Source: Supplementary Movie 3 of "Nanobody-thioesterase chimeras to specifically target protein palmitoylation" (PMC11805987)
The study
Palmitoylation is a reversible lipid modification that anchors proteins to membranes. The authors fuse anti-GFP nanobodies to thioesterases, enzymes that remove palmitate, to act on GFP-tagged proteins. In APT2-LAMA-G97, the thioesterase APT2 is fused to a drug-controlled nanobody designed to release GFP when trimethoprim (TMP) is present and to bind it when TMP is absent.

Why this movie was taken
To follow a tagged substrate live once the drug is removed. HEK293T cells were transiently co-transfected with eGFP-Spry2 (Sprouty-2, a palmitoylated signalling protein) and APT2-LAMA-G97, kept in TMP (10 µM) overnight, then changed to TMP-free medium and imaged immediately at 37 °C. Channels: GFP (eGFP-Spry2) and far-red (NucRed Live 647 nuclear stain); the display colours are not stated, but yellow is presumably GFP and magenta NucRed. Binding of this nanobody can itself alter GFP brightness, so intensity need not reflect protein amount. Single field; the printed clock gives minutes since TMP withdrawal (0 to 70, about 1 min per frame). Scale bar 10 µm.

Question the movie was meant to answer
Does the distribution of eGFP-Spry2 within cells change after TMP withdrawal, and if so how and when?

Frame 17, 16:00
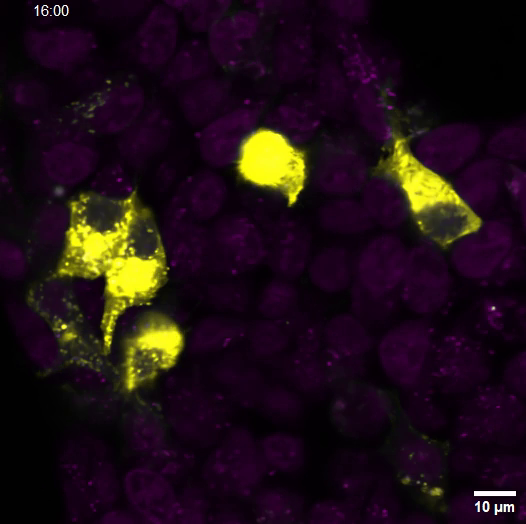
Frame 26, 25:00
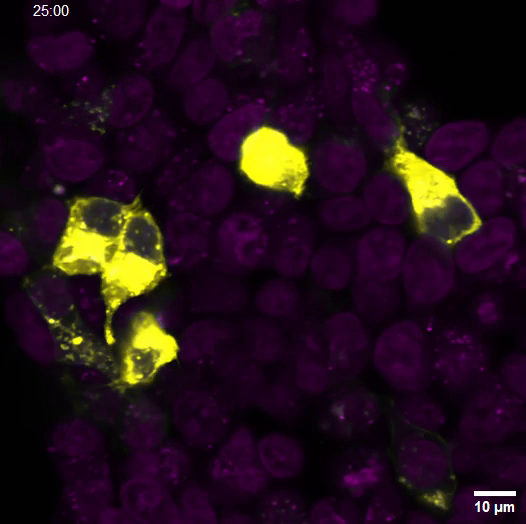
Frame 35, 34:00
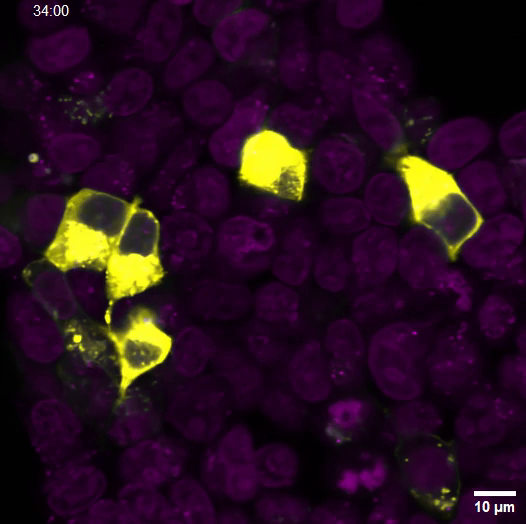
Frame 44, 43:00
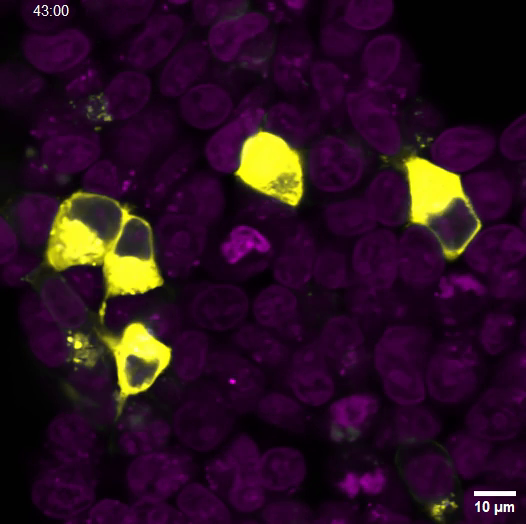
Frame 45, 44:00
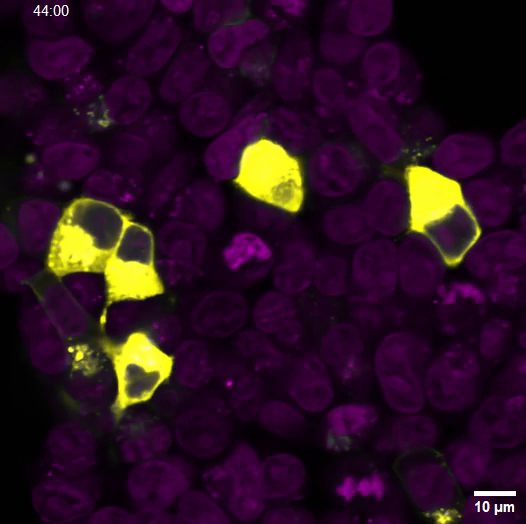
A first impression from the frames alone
A weak expresser concentrates Spry2 into one juxtanuclear cluster, the opposite of cytosolic release. Frames show scattered puncta up to about frame 39. They draw together between about frames 41 and 53 and then brighten as a compact cluster, with no visible cytosolic haze. Depalmitoylated proteins can be trapped again by palmitoylation at the Golgi (established for Ras). It is an inference that the same cycle operates on Spry2 here, and that substrate load decides whether a cell shows a haze or a cluster. Inward vesicle transport during cell rounding, or a higher slice, could do the same.

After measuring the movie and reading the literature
Dim cell's Spry2 dots gather beside the nucleus
In one dim cell, scattered Spry2 dots draw together beside the nucleus and brighten over 70 minutes, and similar clusters were seen by eye in seven dim cells of the two other movies, but whether the drug-released enzyme causes this, or cells merely contract through a shifting focal plane, cannot be told from these movies.

The tests that would identify a cause, a Golgi marker, z-stacks and a live control with TMP kept on or dead APT2, do not exist for these movies. What follows is description plus inference.

The observation is real in the one cell named. Puncta beside its nucleus draw into a compact body: radius of gyration 4.5 to 2.1 um, share of signal within 3 um 0.41 to 0.91, summed green up 2.7-fold, unsaturated, with a surrounding ring near two grey levels. The change is steepest at about frames 40-50. It starts earlier, and frame 1 already shows a juxtanuclear cap.

By eye, juxtanuclear clusters also form, appear or brighten in seven hand-picked dim cells, three in Movie 1 and four in Movie 2. I did not count all dim cells or measure compaction in those seven.

The interpretation, recapture at the Golgi with substrate load deciding between cluster and haze, cannot be decided. Several facts make it unnecessary. Early in all three movies the far-red signal dips and recovers, with basal features at the dip in Movies 1 and 2, so the scattered stage partly samples another level. In two of two cells examined there, a blurred glow precedes the sharp cluster. Static Fig. 4B shows compact perinuclear Spry2 with TMP and without nanobody. Nanobody binding itself brightens GFP, as the authors say. Overexpressed Spry2 sits on endosomes, the late ones perinuclear. I therefore favour membranes gathering during contraction, seen through a shifting slice, at about 55%.

Other results go against a purely optical account. The target's nucleus stays in section, by eye, while its puncta converge, and the steepest compaction follows focus recovery; the target shows no discrete defocused disc. So some inward movement is likely. My attempt to show the same gathering in untransfected neighbours failed numerically: three boxes gave non-monotonic radii and pooled spots no trend. That evidence is by eye only.

Load dependence was not tested. Haze ratios in other dim cells are contaminated by membrane and bright neighbours, and the one dim cell that seemed to pass from cluster to haze may have defocused. A cell with little APT2-LAMA would look like the target too.

Golgi recapture is established for Ras, and depalmitoylation need not release NMNAT2, so the idea is reasonable, but at about 12% here. The paper shows this field in Fig. 4D and does not mention the clustering. What is new is a modest, unreported time course; its main use is to ask for the missing live control.

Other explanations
Exclusive shares, judged not computed. 
1. Depalmitoylation with Golgi recapture, load deciding outcome, 12%. For: falls in the authors' 15-45 min window; the source cites Golgi zDHHCs as acting on Spry2; no haze in the target. Against: static Fig. 4B shows compact perinuclear Spry2 with TMP and without nanobody. Load dependence is untested: I never regressed outcome on expression. 
2. Little or no APT2-LAMA in this cell, so Spry2 stays on membranes, 15%. For: transient co-transfection, no haze. Against: the 2.7x brightening suggests binding, though focus could also raise it. 
3. Depalmitoylated Spry2 retained on membranes without repalmitoylation, 10%. For: NMNAT2 precedent. Against: source fractionation shows Spry2 becoming cytosolic. 
4. Autofluorescent lysosomes or channel bleed, 5%. For: the cluster looks whitish and far-red in it rises 35 to 55. Against: field far-red doubles anyway, and two untransfected reference regions stay at 0-1 green. 
5. Pure focus shift with no movement at all, 3%. Against: puncta converge while the nucleus is in section.

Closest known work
Nearest for the structure: PMC6449699 (passages opened): overexpressed Spry2 on early, late and recycling endosomes, with Lamp1/Rab7 late endosomes enriched near the nucleus; differs in glioma cells, no thioesterase, no clustering time course. Nearest for the proposed mechanism: PMC12804145 (passages opened): Ras leaves the plasma membrane on depalmitoylation and is trapped by repalmitoylation at the Golgi; differs in protein and no recruited thioesterase. PMC4239634 (passages opened): APT1/2 or chemical depalmitoylation does not release NMNAT2 from membranes. PMC2994833 (passages opened): GAP-43 acylation and deacylation at the TGN followed live; different protein. PMC11805987 (source, opened): reports cytosolic release only. Not opened, abstract openings only: PMC7657471 (Spry2 S-acylation by zDHHC17/3/7) and PMC7753935 (nanobody effects on GFP fluorescence). Left as new: only the unreported time course of juxtanuclear gathering in dim cells after TMP withdrawal.

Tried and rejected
Results against or not helping my reading: pooled far-red spot clustering in untransfected areas showed no clean trend (chromatin texture confounds it). Far-red radius in 3 neighbour boxes was non-monotonic (A 2.1 to 2.5, C 3.6 to 4.5, D 2.3 to 4.3 um, frames 1-8 versus 63-71), i.e. it did not show compaction; nuclei move into the boxes. Far-red signal in A rose 186 to 2,667, but field far-red also doubled. Automated nuclear area of the target was unstable, so a constant section rests on eye only. Haze ratios: Movie 1 cell 0.10-0.13 and Movie 2 right cell 0.05-0.11 from frame 50 include membrane and bright neighbours, so they do not show real differences in haze; Movie 2 right-cell frames 38-46 and the main-movie left cell caught saturated neighbours; the lower-right box met the scale bar. The lower-right dim cell of the main movie already had a cluster at frame 1. The left dim cell had cluster and apparent cytosolic signal together. The apparent late haze in one Movie 2 dim cell (frames 60-72) was by eye and could be defocus.

